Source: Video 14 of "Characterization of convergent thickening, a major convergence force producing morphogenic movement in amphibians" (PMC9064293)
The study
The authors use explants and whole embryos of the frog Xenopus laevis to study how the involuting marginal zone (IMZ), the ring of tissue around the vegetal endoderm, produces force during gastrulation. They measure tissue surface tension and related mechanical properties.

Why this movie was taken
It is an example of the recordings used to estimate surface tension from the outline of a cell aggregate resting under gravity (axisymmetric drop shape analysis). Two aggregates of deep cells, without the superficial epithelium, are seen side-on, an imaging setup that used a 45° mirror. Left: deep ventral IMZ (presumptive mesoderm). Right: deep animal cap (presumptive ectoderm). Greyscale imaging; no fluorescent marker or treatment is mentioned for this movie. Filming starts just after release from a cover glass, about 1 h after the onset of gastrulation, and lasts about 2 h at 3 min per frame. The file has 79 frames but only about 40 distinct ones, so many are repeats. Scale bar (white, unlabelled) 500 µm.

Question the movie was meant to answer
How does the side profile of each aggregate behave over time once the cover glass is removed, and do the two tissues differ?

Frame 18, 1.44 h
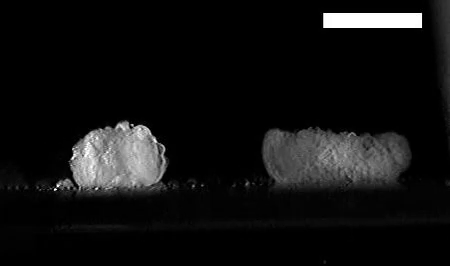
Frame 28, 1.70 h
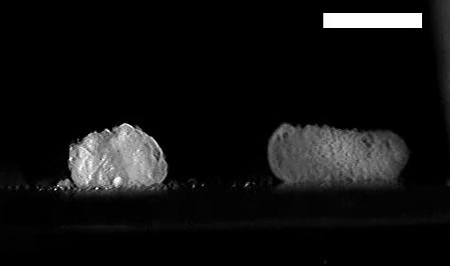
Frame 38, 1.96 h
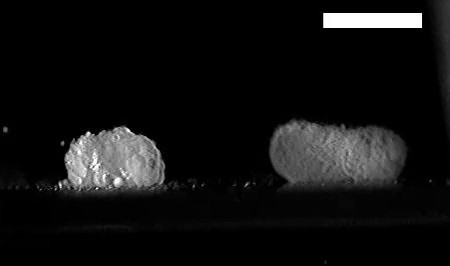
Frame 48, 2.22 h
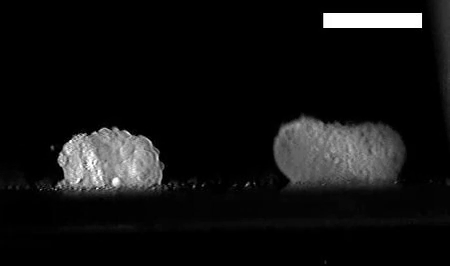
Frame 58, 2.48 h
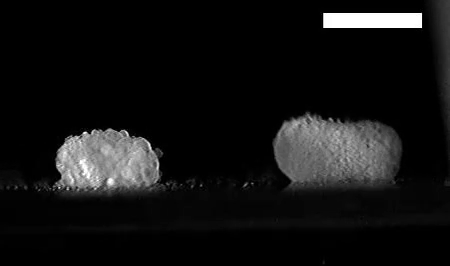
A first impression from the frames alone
Mesoderm surface moves apart at its shoulder while ectoderm surface converges on its top. Seen: between about 1.70 and 2.22 h, features on the mesoderm crest travel away from the ectoderm, while the dark pocket on its ectoderm-facing flank moves down. Points on either side of the shoulder therefore separate. Over the same period, bumps on the ectoderm top come together from both ends. Known: a drop that rounds by lowering its surface area must lose surface, so surface cells should converge or sink inward. Inference: the ectoderm behaves this way, while the mesoderm may locally be creating surface, with deeper cells emerging or surface cells spreading at the shoulder. The scalloped outline appears at about the same time, as expected if newly exposed cells reach the surface. Simple rolling in the image plane is ruled out because the near flank descends; some turning toward the viewer is not.

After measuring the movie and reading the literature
Frog mesoderm clump's surface parts at one shoulder
In one filmed clump of frog mesoderm the visible surface pulls apart at one shoulder, while in the one neighbouring ectoderm clump it gathers toward the top; the mesoderm clump may simply be turning over and deforming as it settles, but the hidden far side leaves this undecided.

Two decisive tests are missing: the far side of the aggregate cannot be seen, and there is only one mesoderm aggregate filmed this way. The cause is therefore open.

The motion is real in that one aggregate. Background debris and a bead stay still. In frames 27-47 crest features move away from the ectoderm at about 3-8 um/min, while the near flank moves at about 1 um/min or less. Three of three motion methods show the shoulder diverging in five of five time windows, by 16-68% per 15 minutes in frames 27-47, against -5 to +3% on the substrate. The one ectoderm aggregate converges on its top by up to 16%, mainly from its left end.

The reader expected both drops to be rounding. In this window only the ectoderm rounds (width/height 2.24 to 1.83); the mesoderm slightly flattens (1.64 to 1.77). So surface loss need not be expected of it.

I favour an irregular aggregate turning over as it deforms, at about 50%. In frames 27-37 all four face quarters move down, the shoulder source is matched by a sink below it, and visible surface changes by only -2% on a model of depth. Two of two tracked bright features descend. One bump appears blurred behind the edge and sharpens as it crosses the crest.

Several results oppose this. In frames 37-47 only one of four quarters moves down, the sink is gone, and modelled visible surface grows 11%. Only one of three blurred bumps crossed the crest. Rigid rotation explains 60-67% of the motion and cannot give a rim that is fast at the crest and almost still at the flank. Stretching of existing surface (about 25%) or emergence of deep cells (about 15%) could therefore contribute, especially in the second half. I noticed no cell opening between tracked neighbours, but did not count systematically. The profile arc grows only about 3%, and scalloping has other causes.

The paper uses this movie for outlines and tension; surface motion was not found in the text available, though the ADSA Methods were out of reach. The authors do guard against rolling in other assays. The nearest opened paper shows circulation in cultured aggregates on adhesive patterns. What is new is small: this one aggregate was neither still nor symmetric, and it flattened while mean ventral tension in Fig 5I rose. That comparison sets one aggregate against a mean of several and does not contradict the paper. Mosaic-labelled aggregates filmed from two sides would decide between turning, stretching and emergence.

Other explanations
(1) Local stretching of existing surface as the mass flattens, about 0.25. For: flattening; arc 159.5 px (frame 33), 157.5 (39), 163 (51), 165.5 (57); +11% modelled visible surface in frames 37-47. Against: about 3% arc growth is far below the 16-68% local divergence, so it would need compensating loss elsewhere. (2) Deep cells emerging, about 0.15. For: persistent divergence in 5 of 5 windows, net visible expansion in frames 37-47, distinct round cells at the shoulder after about frame 40, rim roughness rising from 0.40-0.49 px (frames 21-39) to 0.53-0.64 (frames 45-75). Against: I noticed no cell opening between two tracked neighbours, but this was by eye and not a systematic count; scalloping can also come from loss of debris or looser cells. (3) Active circulation driven by tension or adhesion gradients, a possible driver of either; untested, about 0.05 as a separate explanation. (4) Artefact, about 0.05: drift and duplicates rejected; lighting alone is unlikely because three methods agree and the neighbour moves oppositely, but specular patches may add error. The depth model assumes circular rows, which an irregular aggregate violates; its error is unmeasured.

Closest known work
Nearest opened: PMC11285874 (passages): adherent cell aggregates on micropatterns circulate internally, outward at the substrate and inward above; it cites Marangoni-like motions in aggregates. Same: drop-like flow of tissue in an aggregate. Different: cultured cells, adhesive gel, about 15 um/h, radially organised. Left as new: a one-sided surface source in one frog mesoderm aggregate seen from the side, and the opposite pattern in one ectoderm aggregate. PMC9064293 (source, opened): same movie, outline tension only. PMC7815211 (passages): Xenopus mesoderm explants spread on fibronectin more readily than ectoderm; no side-view surface divergence in the passages read. PMC3563668 and PMC5537356: search results only, not opened. The David/Luu/Winklbauer drop-shape papers cited by the source were not found by the searches.

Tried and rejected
First drift estimate by phase correlation was unstable and replaced by block correlation. First silhouettes were clipped at the crest and included substrate; replaced in a check. Basal debris joins the mask and moves the left edge by about 10 px, so contact width is not used. Pure rigid rotation fitted and found insufficient. Brightest-point tracking locked on the bead; replaced by templates. Patch track used only to frame 37. The crest-bump template slid from the rim onto the face and is not used. Not run: simulated rotation control, systematic count of emerging cells, quantified comparison with Video 13.

